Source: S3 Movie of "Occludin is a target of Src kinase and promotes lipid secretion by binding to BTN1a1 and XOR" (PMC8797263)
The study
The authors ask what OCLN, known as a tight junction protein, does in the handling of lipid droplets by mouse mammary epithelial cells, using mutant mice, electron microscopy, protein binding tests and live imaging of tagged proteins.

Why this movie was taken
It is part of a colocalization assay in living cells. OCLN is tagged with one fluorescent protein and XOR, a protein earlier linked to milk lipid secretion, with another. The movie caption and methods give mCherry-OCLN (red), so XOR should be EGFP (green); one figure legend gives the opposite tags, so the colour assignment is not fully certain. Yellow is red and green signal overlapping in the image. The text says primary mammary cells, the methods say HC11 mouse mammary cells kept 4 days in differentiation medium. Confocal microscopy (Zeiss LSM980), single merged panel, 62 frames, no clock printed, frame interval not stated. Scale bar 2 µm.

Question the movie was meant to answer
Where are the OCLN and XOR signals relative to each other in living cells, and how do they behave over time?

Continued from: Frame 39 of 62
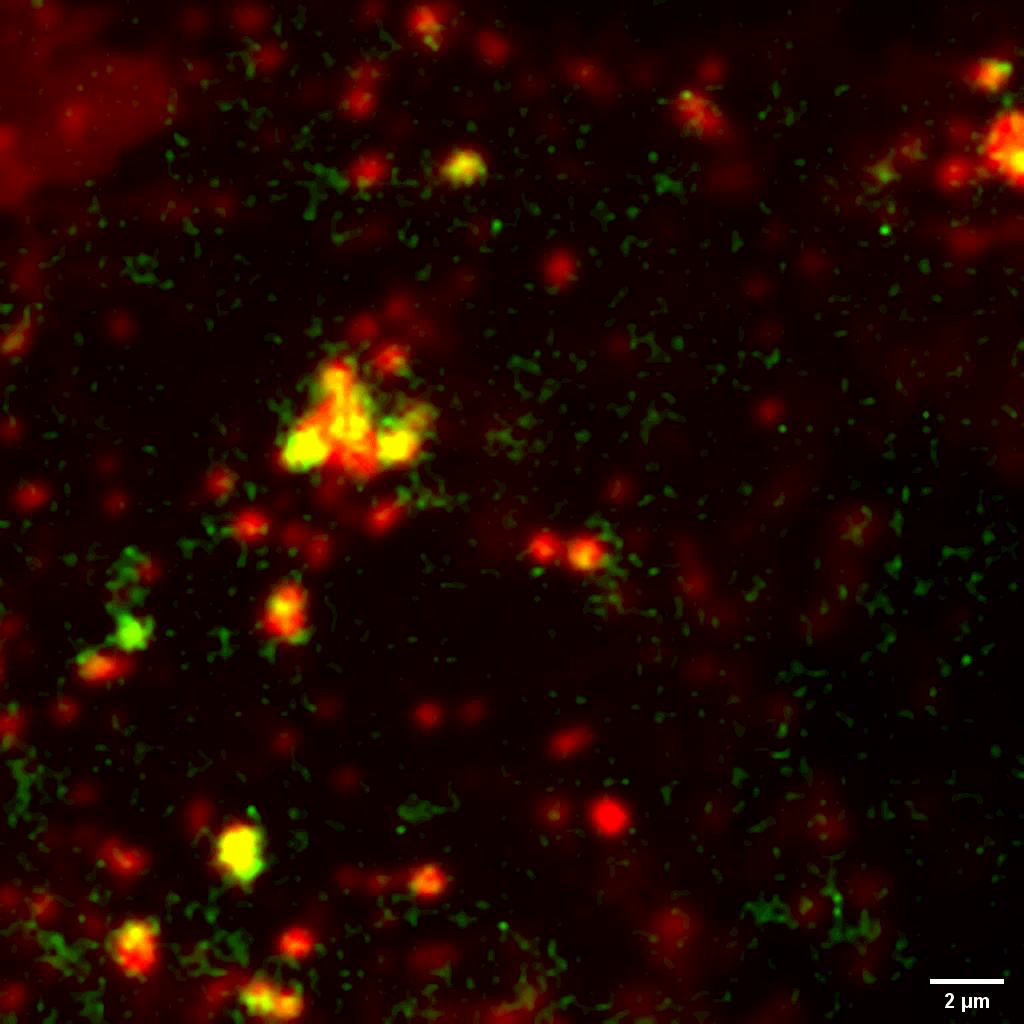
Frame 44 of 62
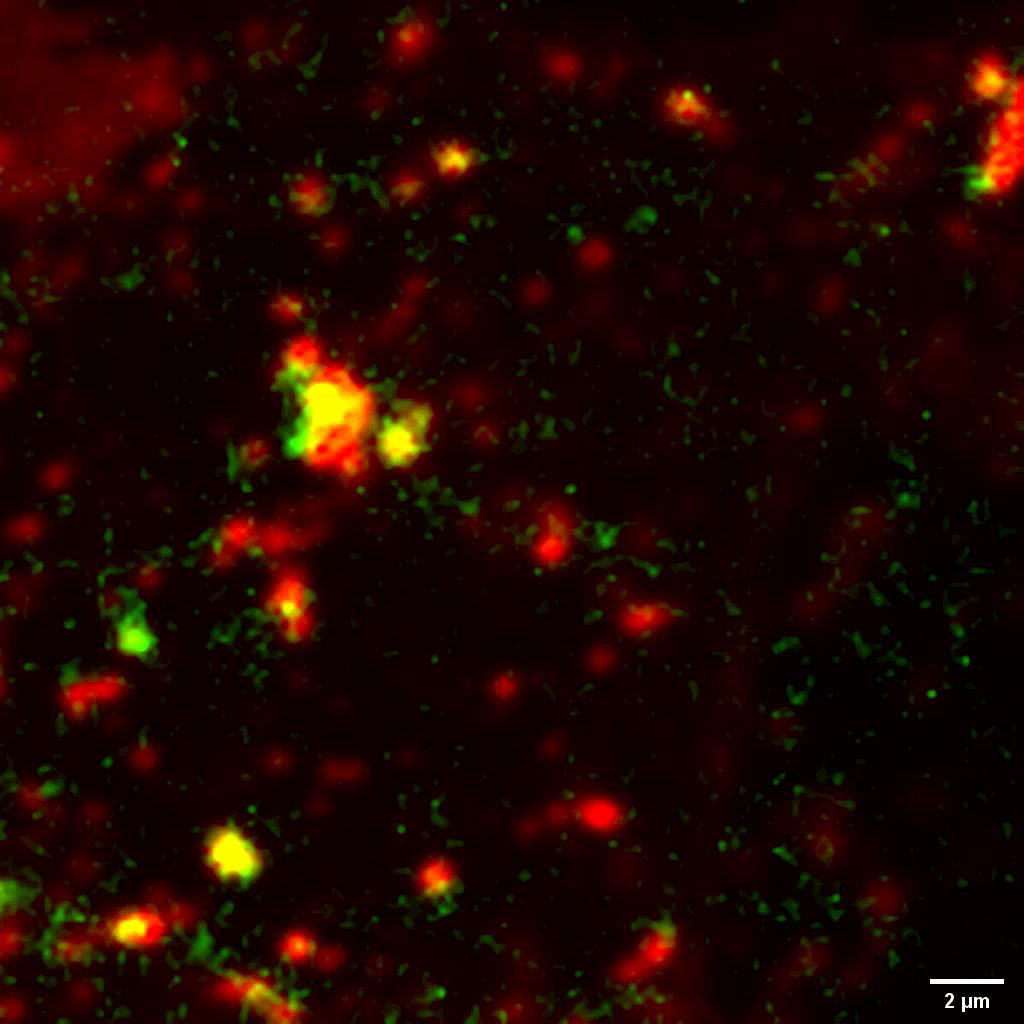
The main cluster packs its double-labelled parts so tightly that their boundaries disappear. The left-end body is still distinct early in the interval, then becomes continuous with the central mass and does not separate again. This is the strongest fusion candidate so far, but dense packing would look the same at this resolution and brightness. XOR later forms a rim at the lower left, with OCLN-rich membrane opposite, so any mixing is incomplete. The smaller bright body stays distinct and ends behind a narrow gap.

Below the cluster, an OCLN arm appears on the cluster-facing side of the double-labelled body, and XOR ends between OCLN-rich ends. I should correct my earlier reading: that polarity was long-lived, not fixed. The punctum possibly shed by the cluster may have contributed, since an OCLN streak briefly lies between them.

To the cluster's lower right, the OCLN-only punctum and double-labelled body nearly merge, then their pairing is lost in the last step. OCLN remains there, XOR lies beside it, and another OCLN body appears over 2 µm away, perhaps the departing partner.

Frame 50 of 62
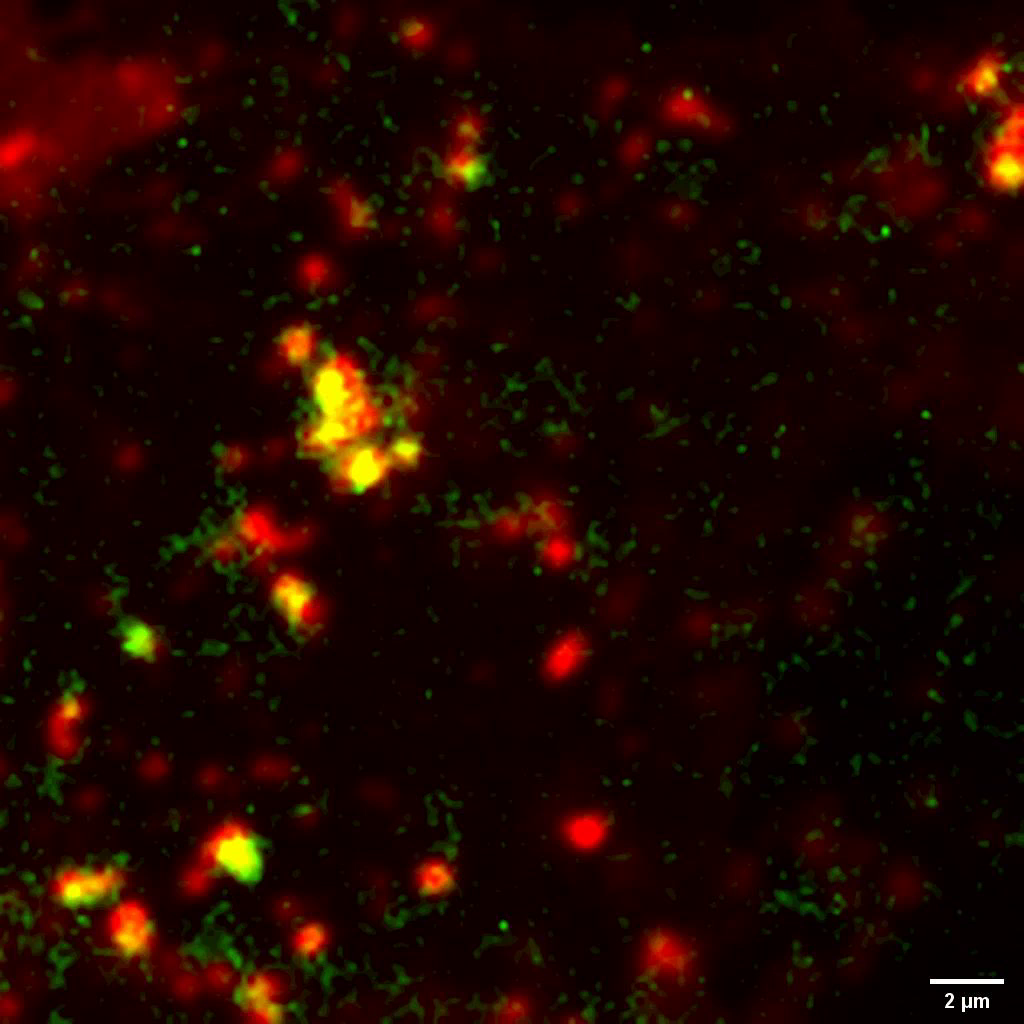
The main cluster is remodelled by a double-labelled body moving around it, and its parts become easier to distinguish again. The smaller bright body shifts about 1 µm from the cluster's flank to its lower edge. Midway, compact XOR is already at the new site while OCLN still marks the old one; both overlap there in the next step and stay together. This again fits one body imaged in OCLN before XOR, followed by docking.

Separate lobes reappear at the left and the cluster ends with several OCLN–XOR cores, so I should withdraw "strongest fusion candidate" from my last note: tight packing explains the lost boundaries better.

To the lower right, an OCLN carrier without visible XOR pauses, then runs nearly 3 µm toward a smaller OCLN punctum. In the last step only one elongated body remains; it may have merged, but overlap or loss of the punctum from focus would look the same.

The XOR-rich body at left still holds its place, consistent with intermittent, carrier-specific transport.

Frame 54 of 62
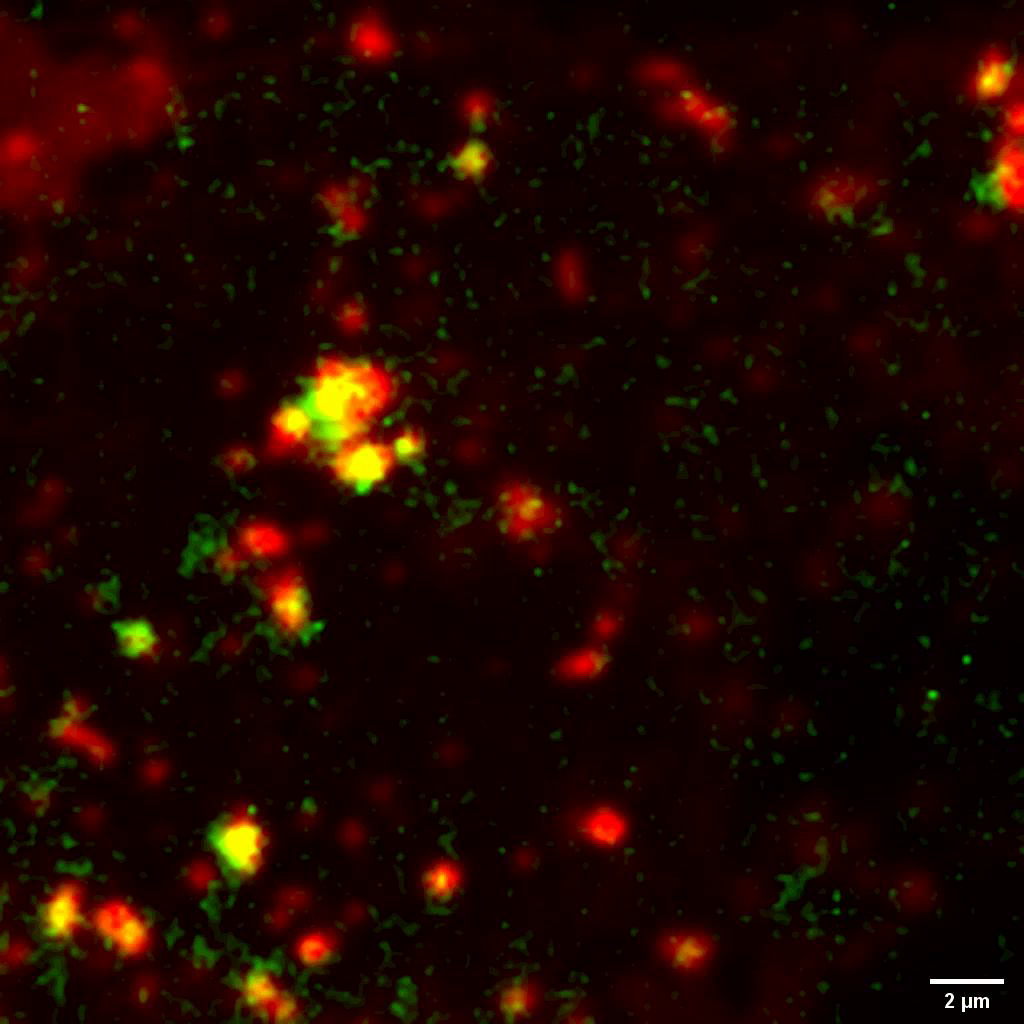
A body carrying both OCLN and XOR moves down the main cluster's left flank, adding strong support for the timing explanation. It rests near the upper left, then covers about 2.5 µm in two steps. Midway, compact XOR lies about 1.2 µm ahead of OCLN; one step later OCLN reaches that site and the signals mostly overlap against the cluster. One carrier imaged in OCLN before XOR fits better than two proteins assembling there. The body remains distinct, so this is contact, not fusion. A carrier near the lower left shows the same lead and catch-up.

OCLN membrane also briefly spans the gap below the cluster: a faint strand over 2 µm long appears for one frame, then an OCLN-rich bulge marks the cluster's lower edge for two frames. A tubule or fast carrier may have delivered OCLN, but the bulge's source is uncertain.

To the lower right, an OCLN-only punctum moves about 1.6 µm to touch an elongated neighbour. Neither gains clear XOR, so OCLN carriers can meet independently of it.

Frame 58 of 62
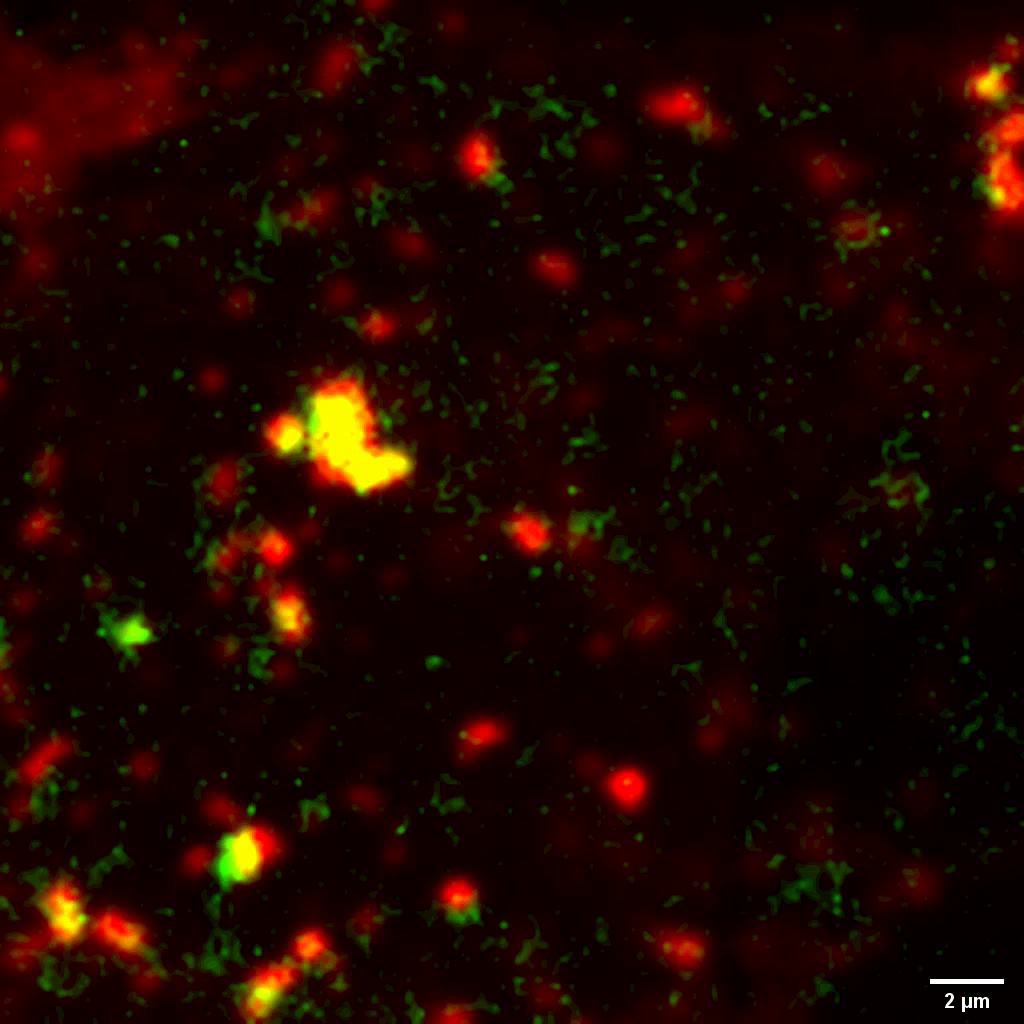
Contact within the main cluster stays reversible. The double-labelled left body presses into the central mass midway through the interval, then pulls back behind a narrow gap with OCLN and XOR still together, supporting crowding or loose tethering over fusion. The small right-hand body and its larger neighbour end as one continuous lobe, but their earlier gap was small, so close packing could explain this.

The OCLN carriers that met to the lower right also part: the elongated one travels about 3 µm toward the lower left over two steps, probably motor-driven, gaining no clear XOR, while a small punctum remains near the meeting place.

Above the cluster, an XOR-bearing body stays beside an OCLN punctum for three steps, then OCLN occupies its site with only weak XOR alongside. The XOR-bearing body may have left or gone out of focus as its neighbour moved in; XOR release is possible.

At lower left, a previously overlapping bright body ends with XOR and OCLN on opposite sides, perhaps starting to move or joined by another OCLN vesicle.

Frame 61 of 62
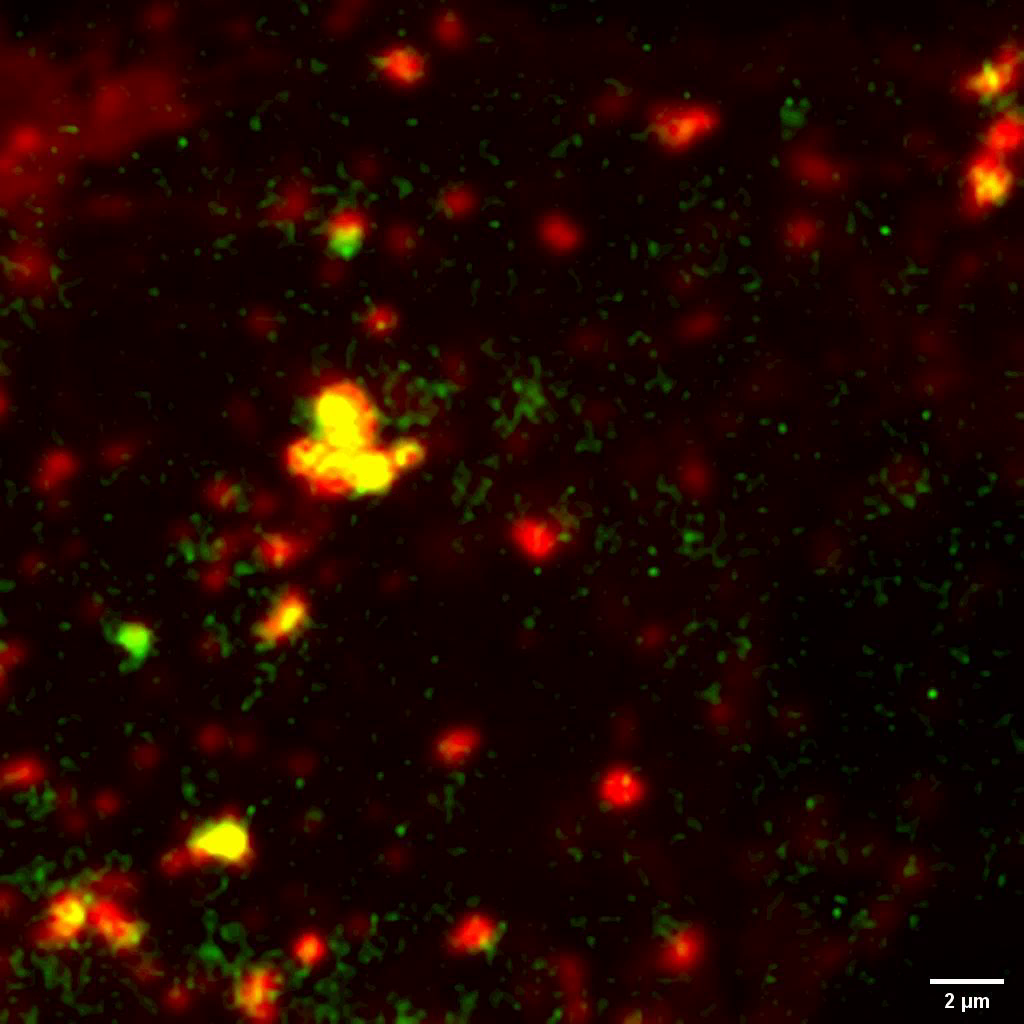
A carrier above the main cluster provides another test of the timing explanation. OCLN starts with weak XOR on the side it is about to move toward, then travels about 4 µm over three steps. Midway, OCLN is stretched and compact XOR lies about 2 µm ahead; one step later OCLN reaches that site and they partly overlap. One motor-driven carrier imaged in OCLN before XOR fits best, which weakens the XOR release I suggested last time. A small OCLN punctum stays near the middle of the path, so part of the stretched signal may have been a second vesicle. At lower left, the bright body shifts nearly 1 µm toward its XOR side and regains overlap, so that offset probably marked the start of a move.

In the main cluster, the left body comes back into contact and slides about 0.8 µm to the lower flank, while the small right-hand body becomes distinct again. Its apparent merger was therefore close packing.

Just below, OCLN and XOR swap sides, then overlap again, fitting a short reversal or a tumbling vesicle. The XOR-rich body at left stays put and keeps a weaker OCLN signal of its own, so the proportion of the two proteins varies between structures.

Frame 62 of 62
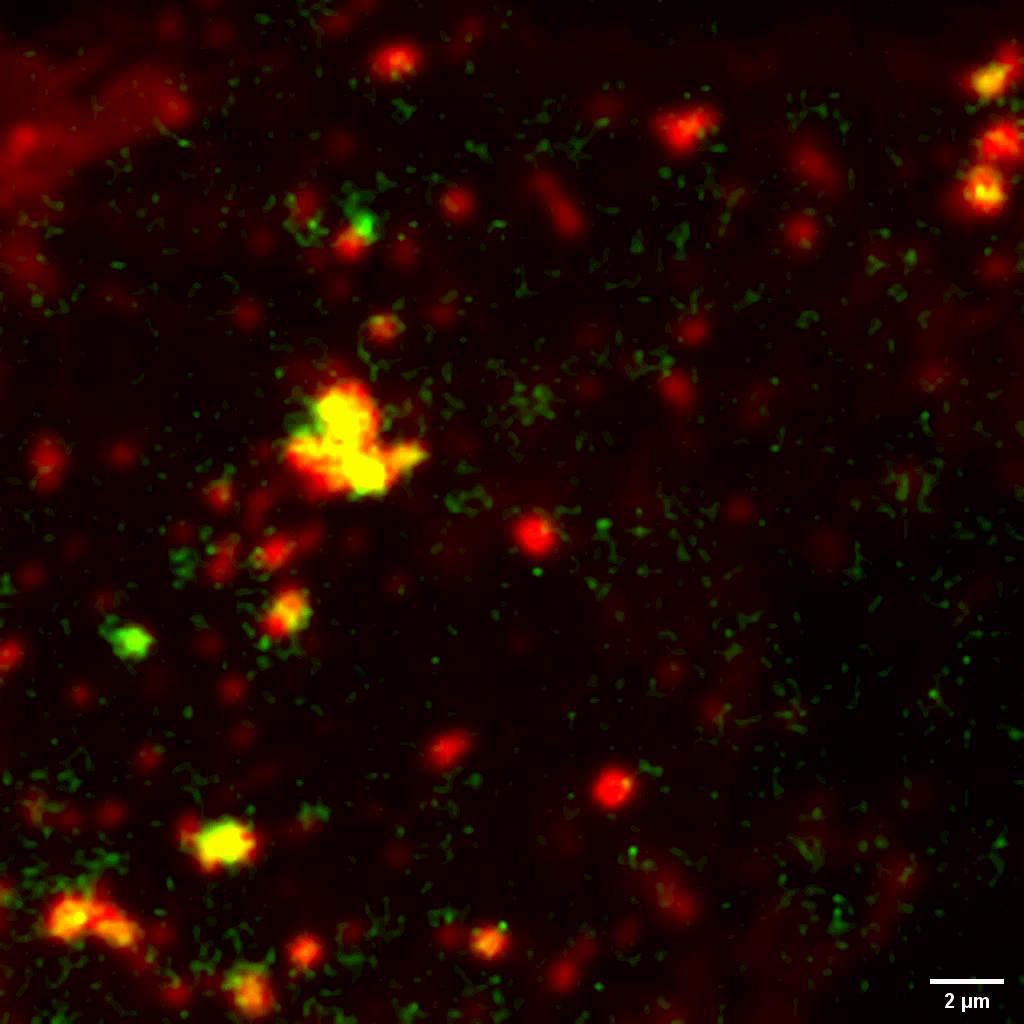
OCLN and XOR stay together in most bright bodies to the end, and their small offsets still largely follow movement. Above the main cluster, OCLN shifts about 0.6 µm to where XOR lay one step earlier, while XOR now lies on the opposite side. This fits one carrier imaged in OCLN before XOR and starting to reverse, though a tumbling vesicle pair would look similar. Near the bottom edge, an OCLN body moves about 0.5 µm toward its XOR side and regains overlap.

OCLN membranes also act without XOR: a rounded punctum above and right of the cluster becomes a rod nearly 2 µm long, a tubule or a carrier moving during the scan. The main cluster barely changes, and the XOR-rich body at left holds still.

Across the movie, then, OCLN and XOR share many travelling bodies, alongside many OCLN-only carriers. Even the still XOR-rich body holds some OCLN, so the sharing is lopsided: XOR bodies usually carry OCLN, while most OCLN carriers show no bright XOR. Shared travel supports a common compartment, but shows neither direct binding nor, without a lipid marker, droplet identity.

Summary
No clock is given, so times are frame numbers. OCLN spans membranes and marks many small mobile carriers here. XOR is largely cytosolic but gathers on fewer, brighter bodies, most of which also carry OCLN. The weak diffuse XOR fades over about the first 20 frames, probably by bleaching. An XOR-rich body at left, also holding weaker OCLN, stays within about 1 µm from frame 1 to 62.

Carriers pause, run and reverse, probably on motors. OCLN-only puncta ran about 2 µm in one step (frames 11–14). A double-labelled carrier ran about 7 µm (14–18) and probably on to over 12 µm from its start (by 24); another reversed (21–24). During fast steps XOR lay ahead of OCLN in about 70% of cases, and overlap returned at rest. The offset follows the coming step, not the past one, so OCLN was probably imaged before XOR.

The main cluster went from a loose chain (frame 1) to a compact mass (44 and 62) as bodies docked, folded in and moved around it (3–5, 31–39, 44–50). Its spread about its centre fell from about 1.8 to 1.0 µm while its double-labelled area changed little, so rearrangement explains this better than growth. Lobes merged visually, then reappeared (44–50, 54–61), fitting reversible crowding. OCLN also formed transient elongated shapes, possibly tubules (3–5, 26–28, 62).

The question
The movie answers it largely. Over all frames, about 77% of bright XOR spots have an OCLN peak within 0.35 µm, against 2% when the patterns are shifted; only 31% of OCLN spots have bright XOR beside them (1% when shifted). Nearly every bright XOR body that holds still carries OCLN, so many unmatched ones are probably caught moving. Some bodies move together and regain overlap after runs (14–18, 21–24, 50–54, 58–61), which argues against chance superposition. The sharing is lopsided: many OCLN carriers travel without visible XOR, proportions differ, and some nearly still bodies keep their signals on different sides (26–31).

In the paper's companion movies, the same OCLN tag avoids PLIN2-coated droplets (1.5% of puncta on PLIN2 signal, below chance) but overlaps BTN1A1 strongly. Signal leaking between channels is therefore an unlikely cause, and OCLN bodies are probably not usually PLIN2-coated droplets. This movie cannot show direct binding or identify the shared bodies, and it shows no secretion event. Protein names depend on the caption's tag assignment.

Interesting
1. XOR, largely cytosolic, rides moving bodies over many micrometres. It may be held on a vesicle before reaching the apical membrane, perhaps with butyrophilin, though overexpressed protein could aggregate. Confidence in shared travel is high; in the cause, low. Test with simultaneous two-channel imaging, lipid dye, butyrophilin, endosome markers and endogenous tags.

2. OCLN-only bodies may include acidic lysosomes; in kidney cells much internalised OCLN is degraded there [PMC4244031]. If both proteins are engulfed, EGFP dims in acid [PMC4207750] while mCherry persists, so XOR could be present but unseen. This is a guess, with low confidence. Test by swapping tags, using acid-resistant fluorophores, adding LysoTracker or blocking acidification with bafilomycin.

3. The main cluster gathers bodies and becomes compact while contacts stay reversible. It may be a trafficking hub near the centrosome: in other work on HC11 cells, tagged OCLN surrounds the centrosome and overlaps recycling-endosome markers [PMC11321699]. It may also be simply a crowded region. Confidence in compaction is fairly high, though focus changes could contribute; in a hub, low. Test with volumetric imaging, centrosome, Golgi and recycling-endosome markers, nocodazole or dynein inhibition, and photoactivation to detect mixing.

